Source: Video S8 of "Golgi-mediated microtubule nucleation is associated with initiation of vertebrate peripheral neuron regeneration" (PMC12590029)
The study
The authors cut the axons of adult rat dorsal root ganglion (DRG) sensory neurons by dissecting and dissociating the ganglia, culture the single neurons, and test what the Golgi and the microtubule nucleation factors AKAP9 and γ-tubulin do after injury.

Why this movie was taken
It is part of a loss-of-function test of AKAP9. The neuron was transfected with GFP-GPI (green, labels cell membranes) and a CRISPR construct targeting AKAP9 that also expresses cytoplasmic blue fluorescent protein (shown in magenta, marks cells carrying the construct). Overlap of the two colours looks white. Neurons without the construct were filmed as the comparison. Widefield time-lapse, single panel, 24–40 h post-injury; the methods give one image every 10–20 min for this type of movie. No clock or scale bar is visible in the frames supplied.

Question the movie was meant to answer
How do the shape and outline of an injured neuron carrying the AKAP9 knockout construct behave over this period, and does it grow an axon?

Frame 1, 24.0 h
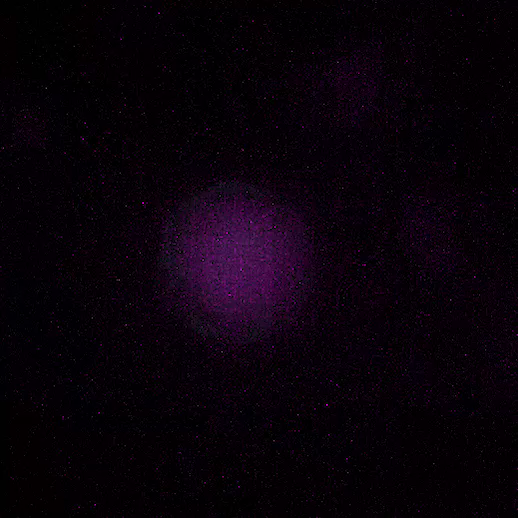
This is a single adult sensory neuron that has lost its axon and must rebuild one from its cell body. In the ganglion, a DRG neuron has one stem axon that splits toward the periphery and the spinal cord; dissociation severs it, leaving a rounded soma. Regrowth needs new membrane, delivered through the secretory pathway, and microtubules that support the process and carry cargo into it. In other cells, AKAP9 is a scaffold on the Golgi that recruits γ-tubulin complexes, so microtubules can be nucleated there rather than at a centrosome. The experiment asks whether an injured neuron can still shape itself and extend an axon when that scaffold's gene is targeted.

At 24 h the neuron is still a compact, nearly round soma with no visible axon. Cytoplasmic BFP fills it, so the construct is being expressed, although this does not show that AKAP9 protein is already gone. GFP-GPI is barely detectable, a faint trace around the margin, probably because little has yet been made and passed through the Golgi to the surface. With so weak a membrane signal, fine filopodia or a thin neurite could be present but missed, so the outline is only a provisional baseline.

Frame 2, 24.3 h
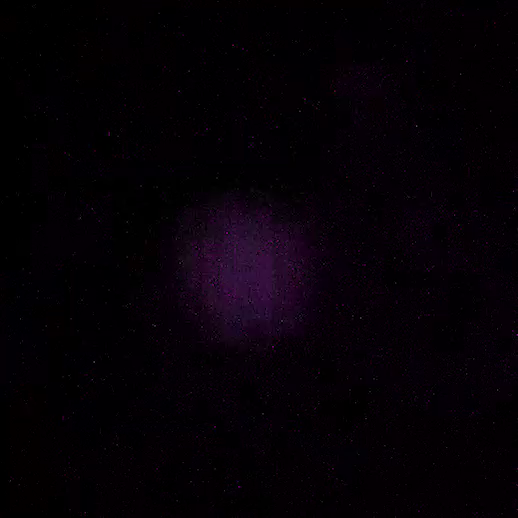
The neuron has not visibly begun to rebuild an axon: over these 20 minutes it stays a compact, rounded soma, with no process or lasting bulge at its edge. That is a short time for an adult DRG neuron, which in culture usually takes hours to establish a neurite, so this pause says nothing yet about losing AKAP9.

The BFP signal falls across the whole soma, but this probably does not mean that the cell is shutting off the construct or degrading the protein, since BFP is generally stable for many hours. Faint haze elsewhere in the field dims too, so bleaching or a focus change is more likely. Leakage through a damaged membrane could also lower a cytoplasmic marker, but the soma keeps its fill and approximate size, which gives no sign of rupture. GFP-GPI remains too weak to trace the surface, so small protrusions still cannot be ruled out.

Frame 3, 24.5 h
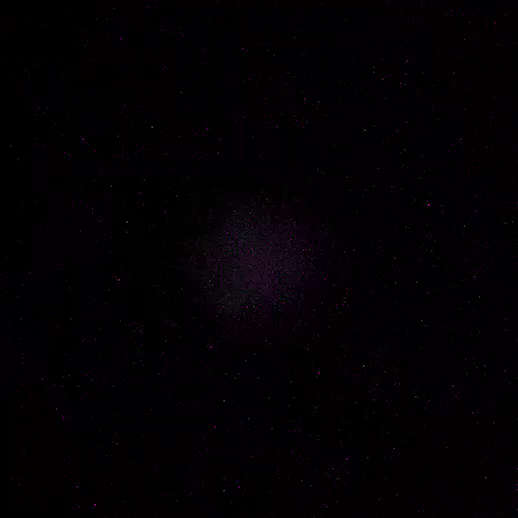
The neuron remains a single rounded soma with no axon or lasting bulge, so it shows no visible start to regrowth. BFP falls again while the cell stays in place, and GFP-GPI, though easier to pick out against the weaker BFP, has itself lost more than half its 24.0 h level. A membrane-bound reporter and a cytoplasmic one dimming together within minutes is too fast for normal turnover and unlike a simple leak of cytoplasm, so a focus or illumination change fits best. The soma's apparently smaller, ragged outline probably reflects its dim edges sinking into noise, not shrinkage, although loss of health cannot be excluded.

The remaining GFP-GPI lies mainly over one side of the soma. This could be membrane on that side, or reporter still in the ER and Golgi on its way to the surface. Because GFP-GPI has not risen, its new visibility comes from the BFP loss and is not evidence of polarised delivery or a chosen axon site.

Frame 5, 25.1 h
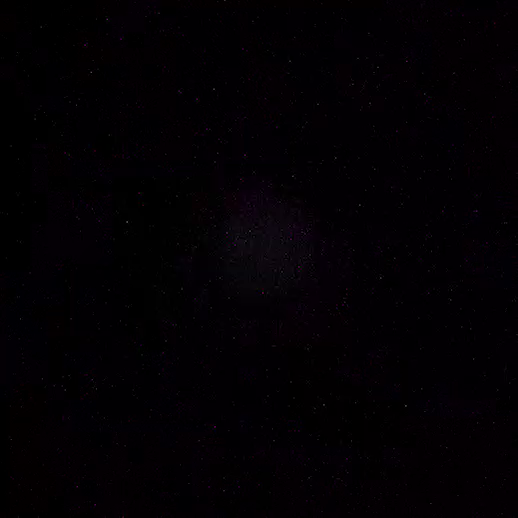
The neuron still shows no axon or lasting bulge an hour into the recording, so nothing indicates that it has begun to regrow. This remains within the normal lag of an adult DRG neuron and cannot be credited to AKAP9 loss.

BFP nearly vanishes from the soma midway through this interval, then partly returns, ending weaker than at 24.5 h. GFP-GPI dips and recovers slightly with it, and the haze elsewhere in the field also disappears. A cell that had leaked its cytoplasm or destroyed the protein would be unlikely to refill within about 16 minutes, and would not darken its surroundings, so a focus or recording change probably explains the dip, which also makes leakage less likely. Bleaching alone cannot explain the recovery, though it may add to the overall decline.

The one-sided GFP-GPI seen at 24.5 h has not persisted: the weak overlap now lies across the middle and opposite parts of the visible soma. That argues against a stable site of membrane delivery. The smaller visible patch is too dim to show whether the soma shrank or moved.

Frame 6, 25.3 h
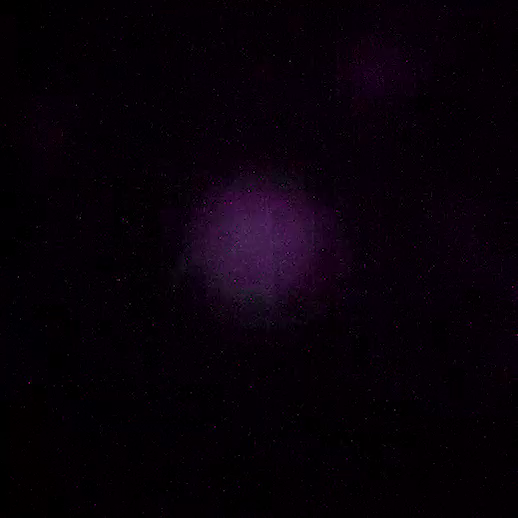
The neuron is still an intact, rounded soma with no axon or lasting bulge, so it has not visibly begun to regrow. BFP again fills a broad, continuous disc centred where the dim patch lay at 25.1 h. The neuron therefore kept its cytoplasm and its place, and the earlier small, ragged outline was mostly lost signal, not shrinkage. BFP rises about ninefold and GFP-GPI about fivefold in one 16-minute step, which new synthesis and folding could hardly supply. A faint patch away from the soma, perhaps another expressing cell out of focus, brightens too, so a focus or recording change fits better. Lasting leakage or heavy bleaching now looks unlikely as the main cause of the earlier fall.

Weak GFP-GPI reaches slightly beyond the BFP along one edge of the soma. This could be surface membrane, or a thin flattened margin holding little cytoplasm, but blur or an offset between channels could produce it too. It would have to persist or extend before suggesting an outgrowth site.

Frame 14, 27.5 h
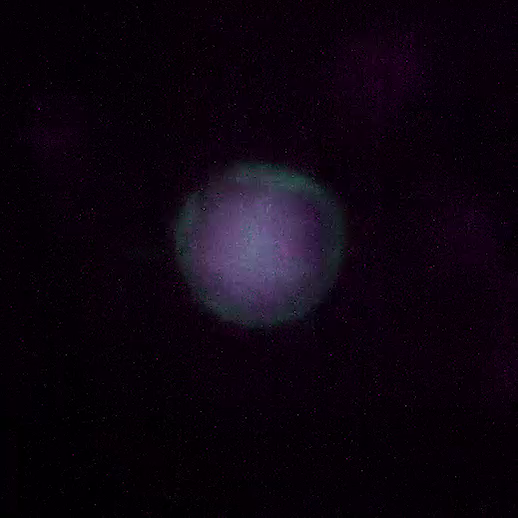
The neuron is now remodelling its edge, pushing out and retracting broad, rounded lobes, and a first thin process becomes traceable, but there is no axon. By 25.9 h one side bulges outward behind a thin GFP-GPI rim. It persists through 26.7 h while a smaller lobe comes and goes near the opposite side; both then recede, leaving the soma nearly round at 27.5 h. At 26.1 h the main lobe keeps about half the soma's BFP but only about a fifth of its GFP-GPI, so cytoplasm has probably entered while ER and Golgi stay behind. A pressure-driven bleb or a thin lamella could do this; a closed vacuole is unlikely. Blebs in other cells usually retract within minutes, but repeated blebbing between images could look persistent.

Roughly opposite the main bulge, a faint GFP-GPI projection is just traceable at 26.9 h and clear at 27.2 h. It could be a filopodium, retraction fibre or early neurite. The edge signal at 25.3 h could have been its base or the membrane rim.

GFP-GPI has risen by about 70% since 25.6 h while BFP stayed level, so reporter is probably accumulating through a working secretory pathway. In the study's film of an unmanipulated neuron, similar lobes move around the soma for hours before an axon emerges, so they cannot be attributed to AKAP9 loss.

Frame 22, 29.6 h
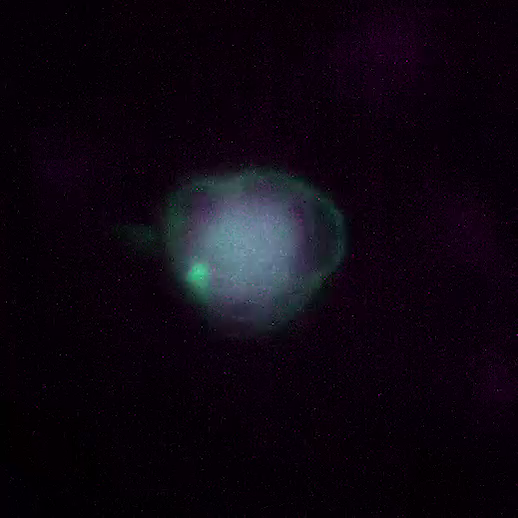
The neuron is again reshaping its margin without committing to an axon. One flank bulges from 27.7 h, reaches farthest around 28.8 h and partly recedes by 29.3 h, while smaller lobes come and go elsewhere. The bulge keeps some BFP, about 40% of the soma's central level at 29.1 h, but only about a fifth of its GFP-GPI, so it is probably cytoplasm from which the ER and Golgi are excluded. A bleb, repeatedly renewed between images, or a thin lamella would both look like this; a sealed vacuole would not.

On the opposite side, the short, faint projection keeps its place and reaches about 0.4 of a soma diameter by 28.0 h. It dims at 28.8 h and is clearer again at 29.6 h, probably with focus, and has not clearly lengthened. It could still be a filopodium, narrow lamella or early neurite.

GFP-GPI continues to gain on a level BFP signal, consistent with ongoing synthesis and delivery. A bright GFP-GPI spot appears near the soma edge between 29.3 and 29.6 h, perhaps folded membrane or clustered endosomes. Adherent debris is possible, and one frame cannot establish targeted secretion.

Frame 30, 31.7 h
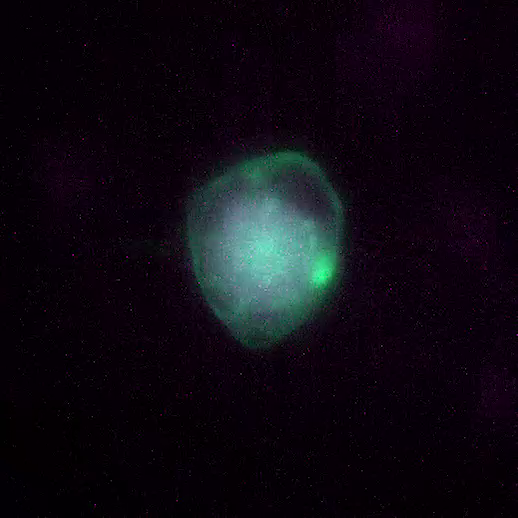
The neuron keeps switching which side protrudes, and it still has not turned any protrusion into an axon. The bulge on one flank is still there at 30.1 h, but by 30.4 h it has gone and a lobe with a strong GFP-GPI rim has formed on an adjacent side. That lobe flattens, the soma is nearly round by 30.9 h, and by 31.2 h a new bulge, already starting at 30.7 h, stands on roughly the opposite side. Local actin assembly and contraction could drive this turnover, probably without enough stable microtubules to hold any one site, but neither is labelled here.

The short projection carries a brighter GFP-GPI swelling at 31.2 h and is dimmer by 31.7 h, yet its base stays put and its tip does not clearly advance. That leaves a stalled neurite or a retraction fibre possible. From 30.4 to 31.2 h faint GFP-GPI traces also stand out at two other places on the margin, so the neuron may be making further contacts there.

The first bright GFP-GPI spot fades by 30.7 h and another is bright across the soma by 31.2 h, so it marks no fixed delivery site. Membrane folds or endosomes remain likely, though soma rotation is possible. GFP-GPI also strengthens over the soma centre, perhaps reporter in the ER and Golgi or overlying surface membrane.

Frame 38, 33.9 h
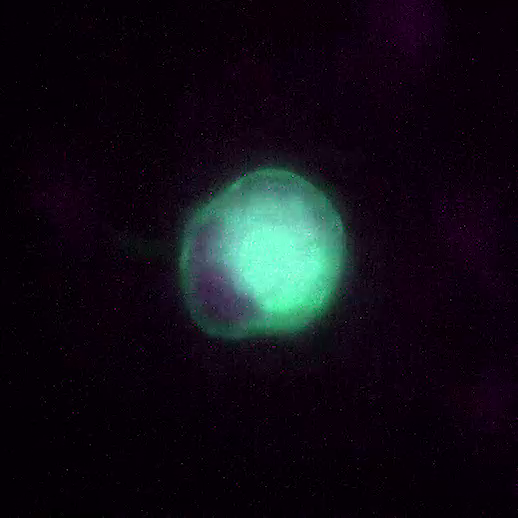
The neuron keeps moving its protrusions around the soma without building an axon. One lobe dominates a flank until 32.8 h and subsides by 33.1 h; a small lobe elsewhere then enlarges and by 33.9 h lies roughly opposite the first. Shifting cortical contractility with local actin assembly could produce this, perhaps as circling blebs, though frames this far apart cannot establish continuous travel.

The 33.9 h lobe keeps about 60% of the soma's central BFP but only about a quarter of its GFP-GPI, again suggesting cytoplasm poor in ER and Golgi. Any thin lobe looks dim beside a thick soma in widefield, so the unequal loss of the two reporters is more telling than dimness alone.

The short projection stays at its old site; a faint tip can be followed a little farther at 33.6 h but not at 33.9 h, so a retraction fibre or slow neurite both remain possible. GFP-GPI rises by about a third over the central soma, reaching the top of the recording's range there by 33.9 h, while BFP stays level. That is consistent with continued synthesis of the membrane reporter, although thicker, displaced contents or focus may add to it. None of this yet isolates AKAP9's role.

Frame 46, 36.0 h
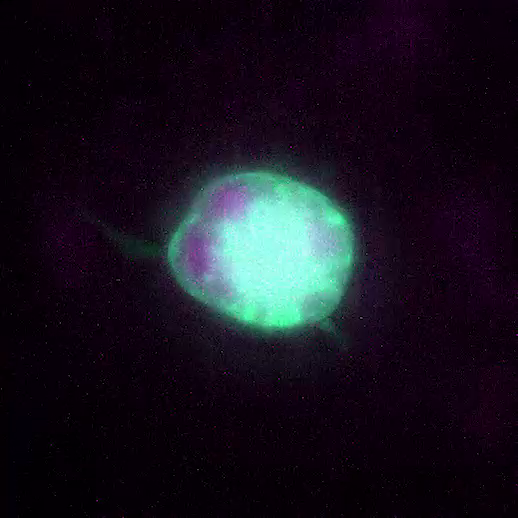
The neuron now bulges at several sites at once while its persistent thin process becomes longer and stronger. A lobe on the process side lasts throughout, others form around the soma, and one opposite the process peaks at 35.7 h and subsides by 36.0 h. These lobes keep BFP but exclude much of the internal GFP-GPI, as expected if cytoplasm enters where the cortex weakens and organelles lag behind. That favours slow blebbing driven by actomyosin pressure, though thin lamellae are not excluded. GFP-GPI brightens in the cleft between two lobes at 34.9–35.2 h, supporting folded membrane there over targeted secretion.

The process carries a GFP-GPI-rich swelling at 34.1–34.7 h, perhaps cargo or a small growth tip. By 36.0 h it spans just over half a soma diameter, its tip about a quarter of a diameter beyond where it was traceable at 28.0 h. That is slow growth at best, since a roughly threefold brighter shaft may simply reveal an existing tip. A second short projection is clear by 35.5–35.7 h. Neither is yet an established axon.

BFP, level from 25.6 h to about 34 h, now climbs by roughly a third in the soma. If this is synthesis, the construct is still building up, so AKAP9 loss may be recent or incomplete.

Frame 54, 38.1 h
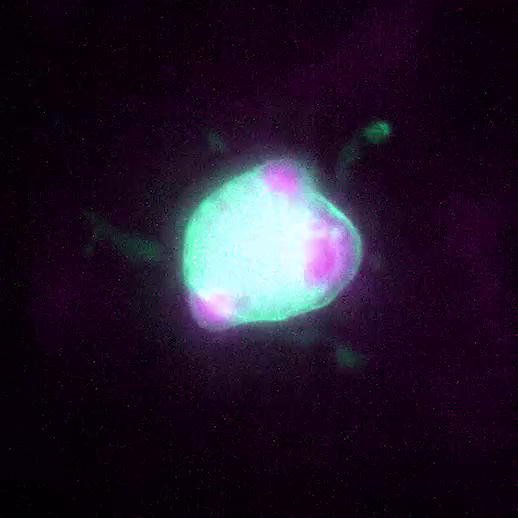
The neuron now sends out several short, thin processes while blebs appear to circle its soma, but no process becomes a dominant axon. A new process appears by 36.3–36.8 h and carries a GFP-GPI-rich bulb from 37.3 h, which could be a small growth cone or a stalled end. Another lengthens until 37.3 h, then shortens or drops out of focus, and smaller ones appear from 37.3 h. The oldest process forks faintly, but its tip has not advanced since 36.0 h. Probably these neurites compete without one gaining enough stable microtubules to win; retraction fibres fit the newly extending ones poorly.

The main lobe shifts stepwise around the soma from 36.0 to 37.3 h, about half the circumference, then stays on that flank, while a second follows the same direction before settling. This strengthens the circling-bleb idea, and because the process bases keep their places, whole-cell rotation is unlikely. The lobes are rich in BFP and poor in internal GFP-GPI, consistent with cytoplasm pushed past a weakened cortex.

BFP rises by about another half in the soma, and in the lobes too, where GFP-GPI is not saturated, so the gain is not just overlap from the brighter membrane reporter. Construct expression is probably still increasing as the processes appear, which leaves the degree of AKAP9 loss at this stage uncertain.

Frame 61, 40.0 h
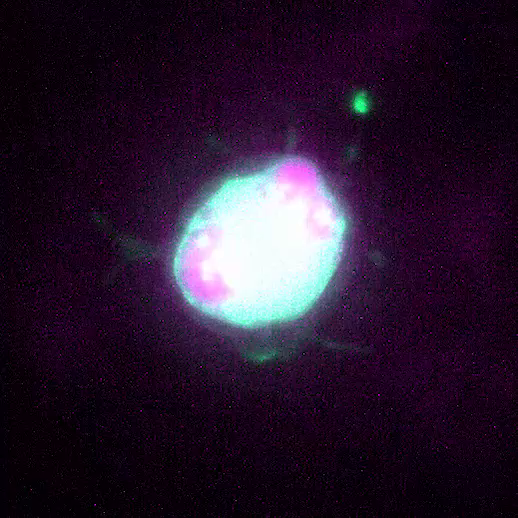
The neuron ends the recording at 40.0 h with an active, blebbing soma and several short processes, but no axon. One BFP-rich lobe can probably be followed around the flank from 38.4 h, past the oldest process and on toward the bulbed process by 39.7 h. Another slides briefly the opposite way until 38.7 h, so the lobes do not all circle together. With process bases staying put, this points to local weakening and resealing of the cortex rather than rotation of the whole cell. By 40.0 h a fresh lobe has risen beside the oldest process.

The bulbed process does not mature: its end condenses and its GFP-GPI about doubles between 38.1 and 38.9 h, while a dim gap separates it from the remaining shaft. The bulb shifts mostly sideways, favouring a stalled end or pinched-off fragment over a growth cone, although focus could hide a thin link. A new short process appears by 38.9 h, another loses its swelling and thins, and the oldest fork sharpens but draws back slightly. A GFP-GPI-bright crescent beside the soma at 40.0 h is too new to interpret.

BFP climbs further, nearing the recording's limit. The neuron starts processes without consolidating one, as failed microtubule support could explain. The construct-free neuron in the companion film already has long processes at 24 h, but that is one cell, and AKAP9 protein is not shown here.

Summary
A cut DRG neuron must rebuild its axon from the soma, using newly secreted membrane and microtubules to extend and stabilise a process. This neuron stays alive and reshapes its surface but does not establish an axon. From 24.0 to 25.3 h it is a compact soma; both reporters and the surrounding haze nearly vanish around 24.8 h and return, so that dip is probably optical or a recording change. From 25.9 h, broad lobes rise and subside around the soma, keeping BFP but little internal GFP-GPI. GFP-GPI outlines the surface by 27.5 h and rises about fivefold over the soma from 25.6 to 33.9 h, when it reaches the recording's limit. BFP stays level until about 34 h, then more than doubles by 38.9 h. One short process, traceable from 26.9 h, extends or becomes visible by about a quarter of a soma diameter between 28.0 and 36.0 h and then stops; others are clear from 35.5 h. At 40.0 h several faint processes surround a lobed soma. Contractile pressure probably drives the lobes, while microtubule support may be too weak to consolidate a process. Neither actin nor microtubules are labelled.

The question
The neuron carrying the knockout construct repeatedly changes outline and grows no established axon by 40 h. The movie answers this clearly from about 27.5 h; before that, weak GFP-GPI could hide fine processes. It answers AKAP9's role only partly. In the study's film of an unmanipulated neuron, similar lobes move around the soma for hours, then an axon breaks out about 9.5 h into the recording and grows and branches. The lobes are therefore not specific to AKAP9 loss; the failure to turn a process into an axon is the difference. The construct-free neuron in the companion film already has long processes and a broad lamella at 24 h, so it began in a different state. A second construct-expressing neuron, filmed at 48–64 h, is also lobed with only a short stub, which makes simple delay of a few hours less likely. These are single cells, BFP does not prove protein loss, and its late rise means loss could be recent or incomplete. Poor health, late reporter expression or light damage could also contribute.

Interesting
1. Some BFP-rich, GFP-GPI-poor lobes travel around the soma (36.0–39.7 h). They could be blebs moving through a weakened cortex. In human endothelial cells a microtubule-depolymerising agent causes blebbing through GEF-H1 and Rho (PMC7339229), so weak microtubules might prolong a normal blebbing phase here. Movement is fairly certain, the mechanism only a guess; an off-centre nucleus could explain one such region, but not several. Image actin, myosin and DNA every few seconds, with and without blebbistatin, in control and knockout neurons.

2. One process ends in a compact GFP-GPI-rich body beyond a dim gap in its shaft (37.3–40.0 h). This could be a stalled tip or local degeneration. The change is clear, but separation is uncertain. Image a cytoplasmic filler and microtubules in focal stacks, and bleach the bulb to test continuity.

3. GFP-GPI rises hours before BFP, and short processes become common while BFP is still climbing. Membrane reporter may be made and delivered without direction, while editing may finish only late. Both rises are clear, though late soma saturation hides their full size. Stain AKAP9 in cells fixed at 24, 34, 40 and 60 h against BFP level, and compare surface with total GFP in control, knockout and AKAP9-rescued neurons.

